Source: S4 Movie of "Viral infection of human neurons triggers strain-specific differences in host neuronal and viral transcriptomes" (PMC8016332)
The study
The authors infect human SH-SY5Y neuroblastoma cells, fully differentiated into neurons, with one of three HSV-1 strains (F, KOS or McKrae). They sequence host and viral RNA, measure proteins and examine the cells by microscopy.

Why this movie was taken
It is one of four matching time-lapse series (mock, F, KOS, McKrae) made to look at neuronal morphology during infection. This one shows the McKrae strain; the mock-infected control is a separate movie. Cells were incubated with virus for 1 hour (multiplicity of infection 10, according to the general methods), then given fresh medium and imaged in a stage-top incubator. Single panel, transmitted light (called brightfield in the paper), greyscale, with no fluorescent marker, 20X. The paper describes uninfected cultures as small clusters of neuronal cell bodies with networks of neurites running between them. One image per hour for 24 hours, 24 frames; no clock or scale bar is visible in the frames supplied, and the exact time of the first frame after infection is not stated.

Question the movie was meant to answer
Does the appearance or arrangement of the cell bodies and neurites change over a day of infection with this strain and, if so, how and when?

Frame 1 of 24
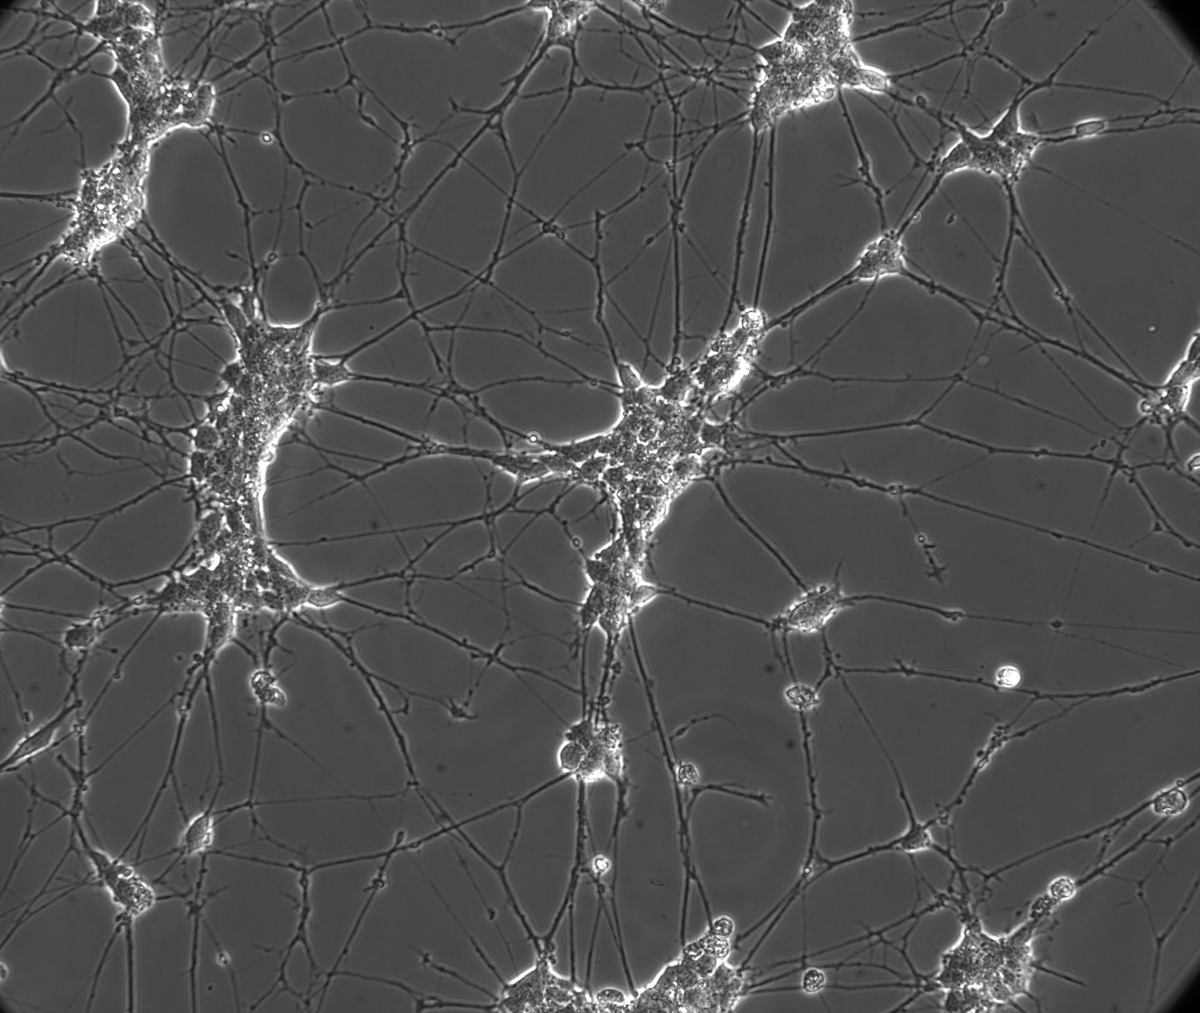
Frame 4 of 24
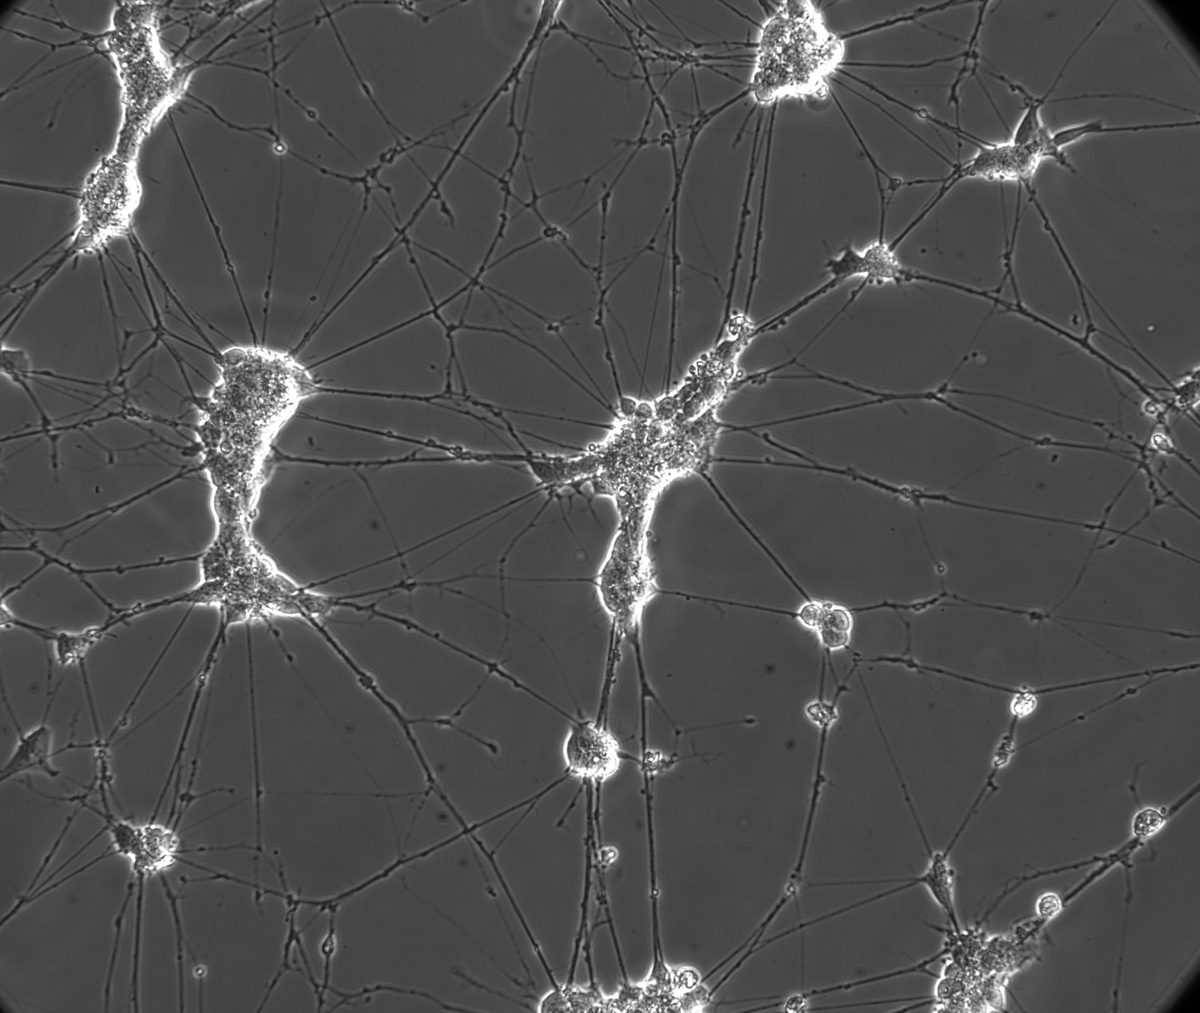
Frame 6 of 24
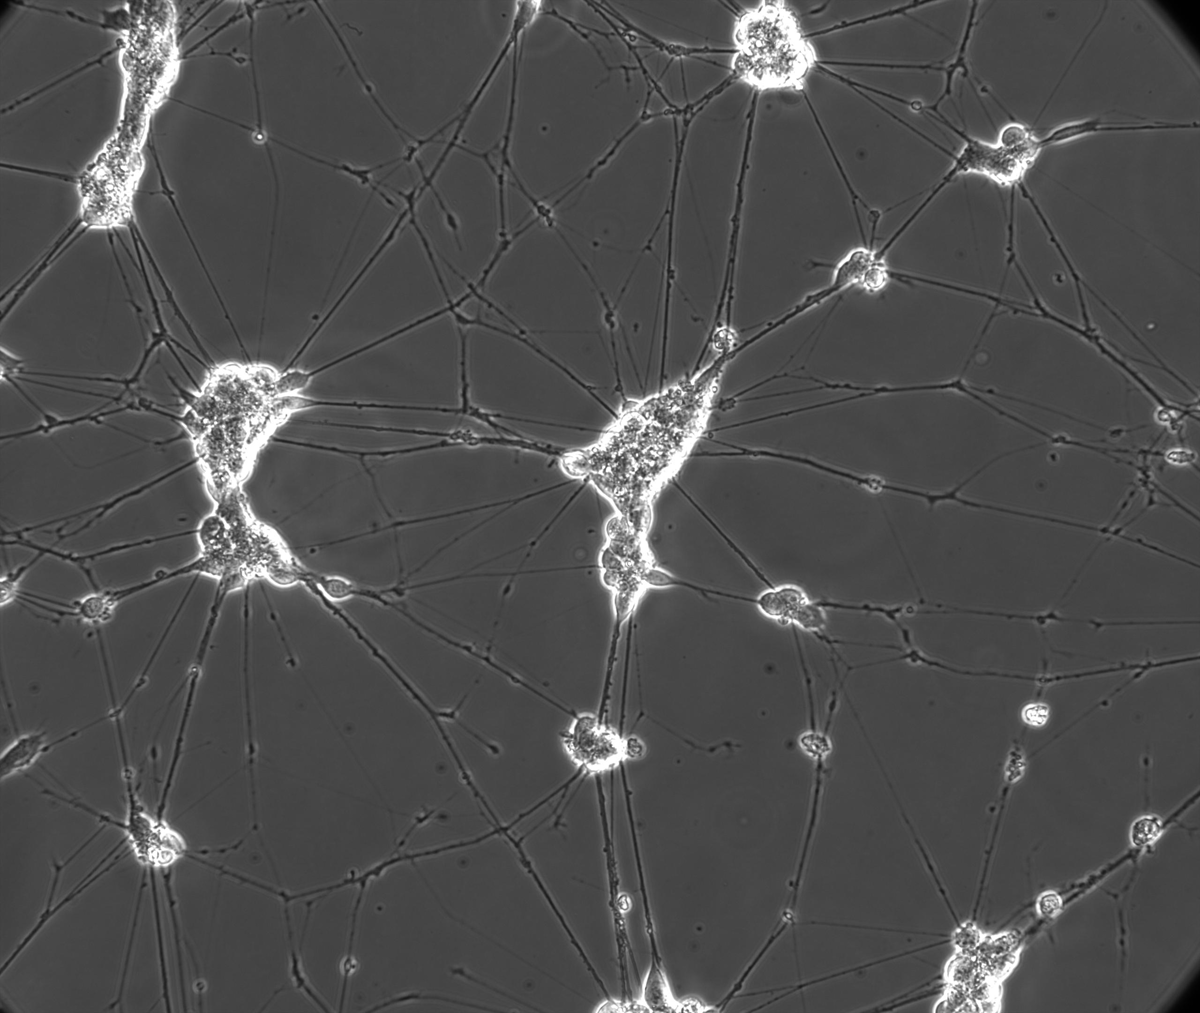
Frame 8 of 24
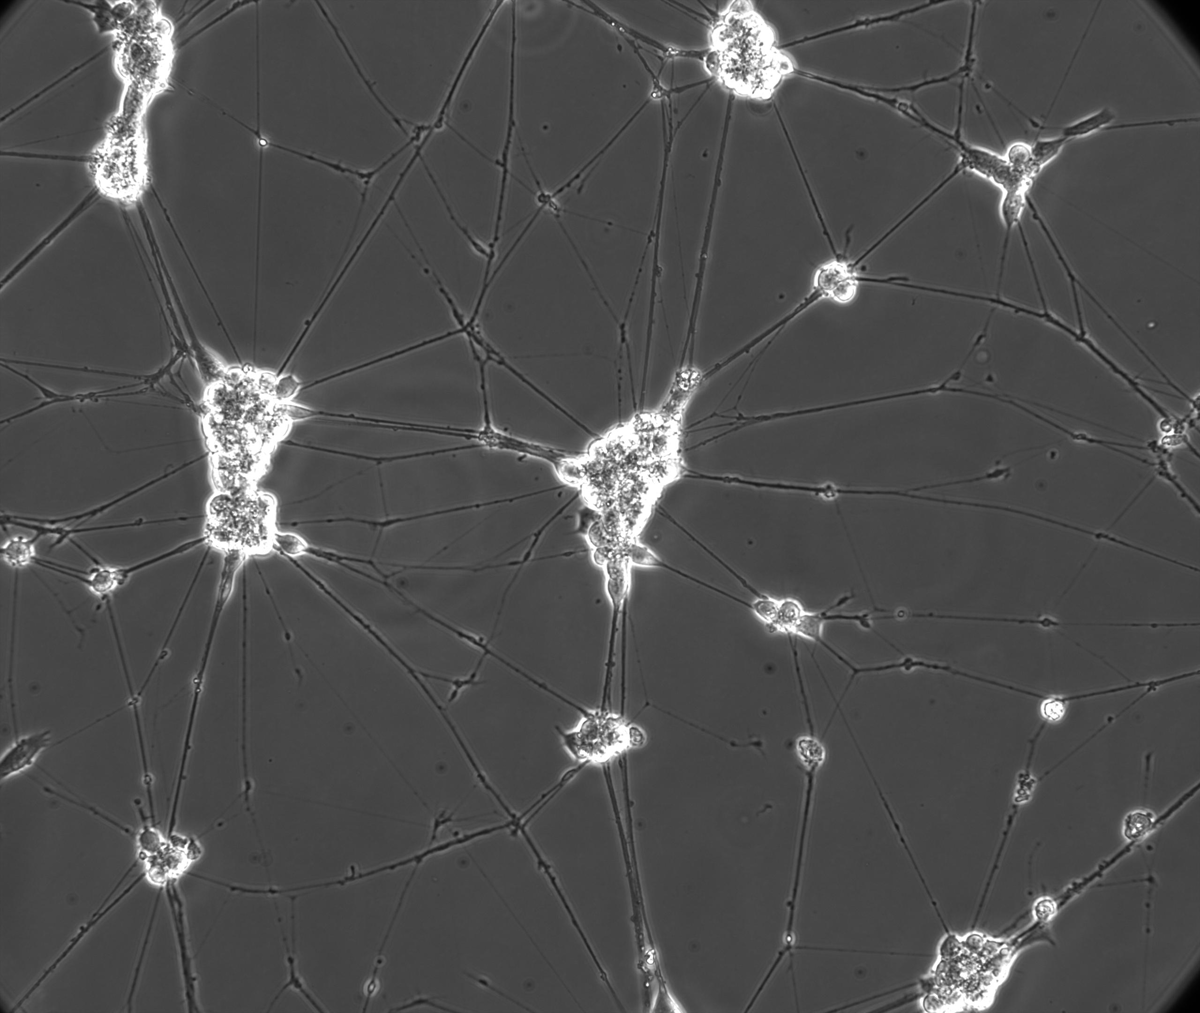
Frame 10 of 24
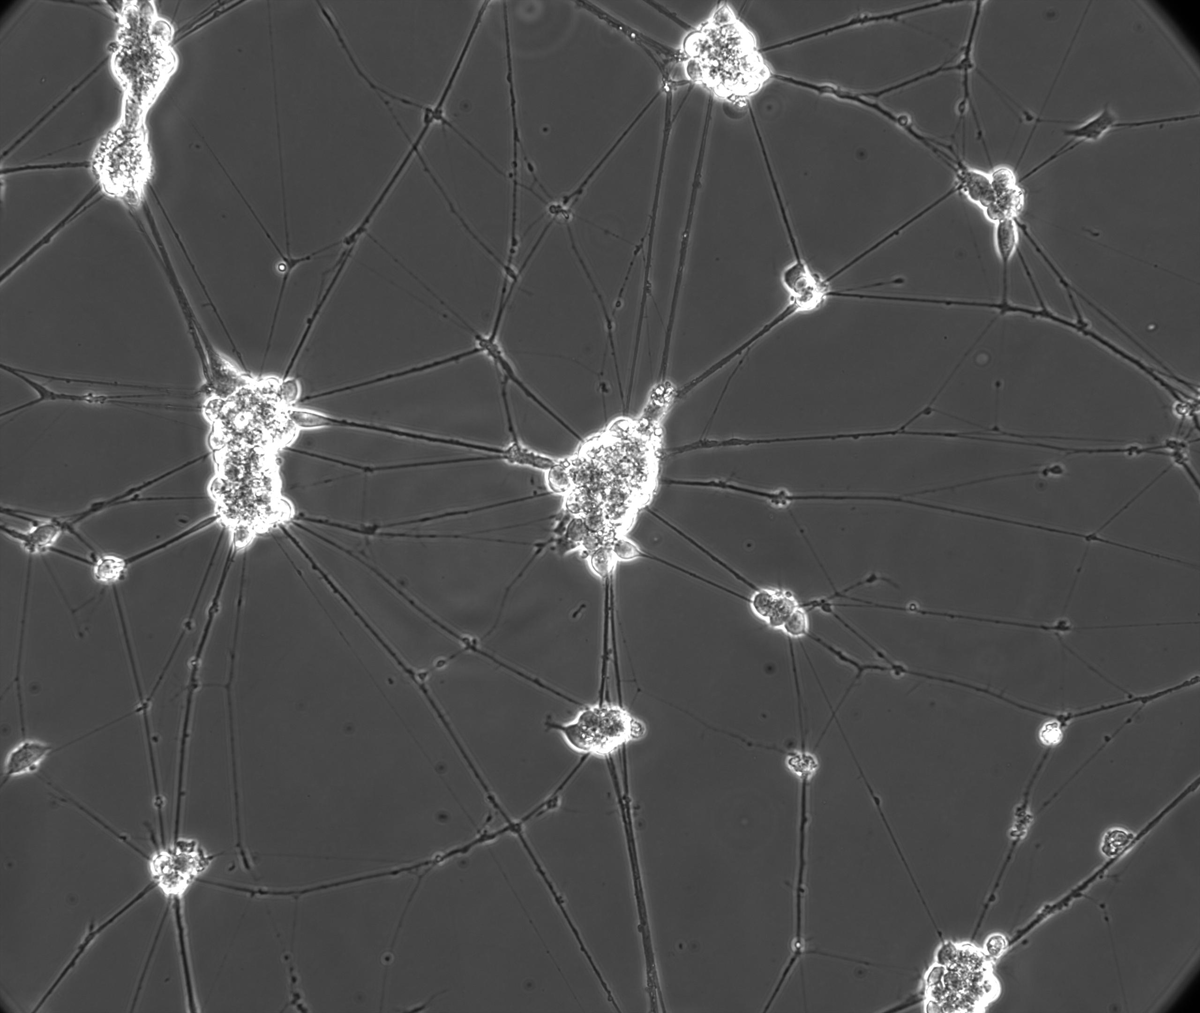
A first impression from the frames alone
Neuronal clusters contract within the first hours of the series, before any visible cell damage. Seen: broad, spiky clusters narrow and brighten from frames 2-4, and single somata bulge from their edges by frame 6. There is no lysis, blebbing or fragmentation at this stage. The earlier notes report that mock clusters stayed spread and that F and KOS clusters compacted. Inference: cortical contraction rises or substrate grip falls, and this shift precedes classical cytopathic damage. An entry-linked signal, an immediate-early or early viral product, or a factor in the inoculum could each trigger it. The start time after infection is not stated, so the viral stage is unknown. This is the strongest answer to the movie's question.

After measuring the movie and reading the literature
Infected neuron clusters pull together within hours
Within about six hourly frames of infection, most clumps of human neuron-like cells shrink and round up while their thin processes bundle or disappear, which mock-treated cells do not do; the paper already reports this change, including at six hours for this strain.

Untested first: nothing in these movies marks virus, force or adhesion, and there is no inactivated-virus control. Cause and mechanism are inferred.

What is seen: in the McKrae movie, clusters start broad and spiky and by frame 6 are narrower, brighter and edged by rounded cell bodies. Nine of 11 clusters lose more than 10% of their area by frame 6 and 10 of 11 by frame 12; two small ones do not by frame 6, and two of the nine are small pieces that left the mask. The two large clusters lose 39% and 35% by frame 6. So most clusters contract, not all. Background, drift and frame repeats do not explain it.

It repeats with virus: 7 of 11 clusters with F and 6 of 8 with KOS, against 0 of 8 in mock. From a frame-2 baseline mock gives 2 of 7, with no median change. This is one field per condition, and a stricter whole-field mask shows a weaker effect: -23% McKrae, -8% F, 0% KOS.

The phrase 'before any visible cell damage' needs correction. Fine processes are lost or bundled in the same hours: the process index falls 36% by frame 6 and stays flat in mock. Rounding is itself classical herpes cytopathic change (established knowledge). At one frame per hour, neither contraction nor process loss can be placed first. What is missing this early is lysis or gross fragmentation.

The likely cause is loss of grip under existing network tension (inference). The authors' SEM of McKrae at 6 hpi shows rounding, clustering, bundled neurites and less matrix, and they report loss of contact adhesion by 12 hpi. Their 6 hpi immunofluorescence does not plainly show compaction or a fall in beta-catenin with McKrae. Stronger contraction, and virion contact without gene expression, both remain open, because mock received only medium. The published 12 and 24 hpi panels match about frames 12 and 24 by eye. The McKrae titre has not risen by 6 hpi, so contraction starts before new virus is detected.

The source paper reports rounding and clustering with all strains by 12 hpi and with McKrae at 6 hpi. The nearest other paper opened, PMC7940845, finds neurite-marker loss from 4 hpi in cortical neurons. Only the hourly numbers are left as new; a later process loss with F is a weak lead that cluster area does not support. The finding is real, ordinary and already described.

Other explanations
(1) Medium change, handling or normal SH-SY5Y aggregation: about 0.05. For: mock condenses slowly (whole-field 247k -> 204k px by frame 24). Against: 0 of 8 mock clusters shrink >10% by frame 6 or 12 from frame 1, and processes are kept. Mock had medium only. (2) Virion contact/entry or an inoculum factor without viral gene expression: about 0.15. Not excluded; purified virions are stated for RNA-seq and dose tests, not explicitly for live imaging. (3) Active rise in actomyosin contraction, as first inferred: about 0.3 as a contributor; not separable from release of grip here. (4) Drift, focus or display artefact: under 0.02 for the shape change. A frame 1-to-2 jump in mock area (247k -> 277k px) may be focus settling, which is why a frame-2 baseline was also used.

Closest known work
PMC8016332 (opened, the source): same cells and virus, rounding and clustering already at 6 hpi by SEM; only the hourly course is not quantified. PMC7940845 (opened, passages): HSV-1 in primary cortical neurons at MOI 5, loss of neurite markers from 4 hpi, shrunken neurons by 8 hpi; fixed cells, no cluster contraction. PMC12584624 (opened, passages): HCMV in iPSC-derived neurons, neurites leave the matrix and retract over days; different virus. PMC5850399 (abstract only): review of HSV-1 and the neuronal cytoskeleton. Left as new: only the hourly numbers.

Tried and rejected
First segmentation returned no output; replaced by a check. Measurements against the reading: whole-field area at T=22 falls only 23% in McKrae by frame 6, 8% in F and 0% in KOS, and rises 44% in mock; this mask tracks bright texture, which grows as cells round up. At T=12 only 4 of 8 McKrae clusters shrink >10% by frame 6 from frame 1 (8 of 9 from frame 2), at T=18 4 of 8 from frame 2; at T=12 from frame 2 the mock median dips to 0.61 at frame 8 (N=5, unstable mask). 'Contraction before process loss': half-times 3.4/4.3 (McKrae), 3.4/3.6 (KOS), 5.7/6.4 (F) are under one frame apart, so no order is claimed. Mock half-times are meaningless because nothing falls in that window. The central cluster may merge with a neighbour at frame 7. 'F starts later' was narrowed after a check. Searches on rounding, adhesion and force gave no closer paper. Frame-to-hpi matching was by eye only.

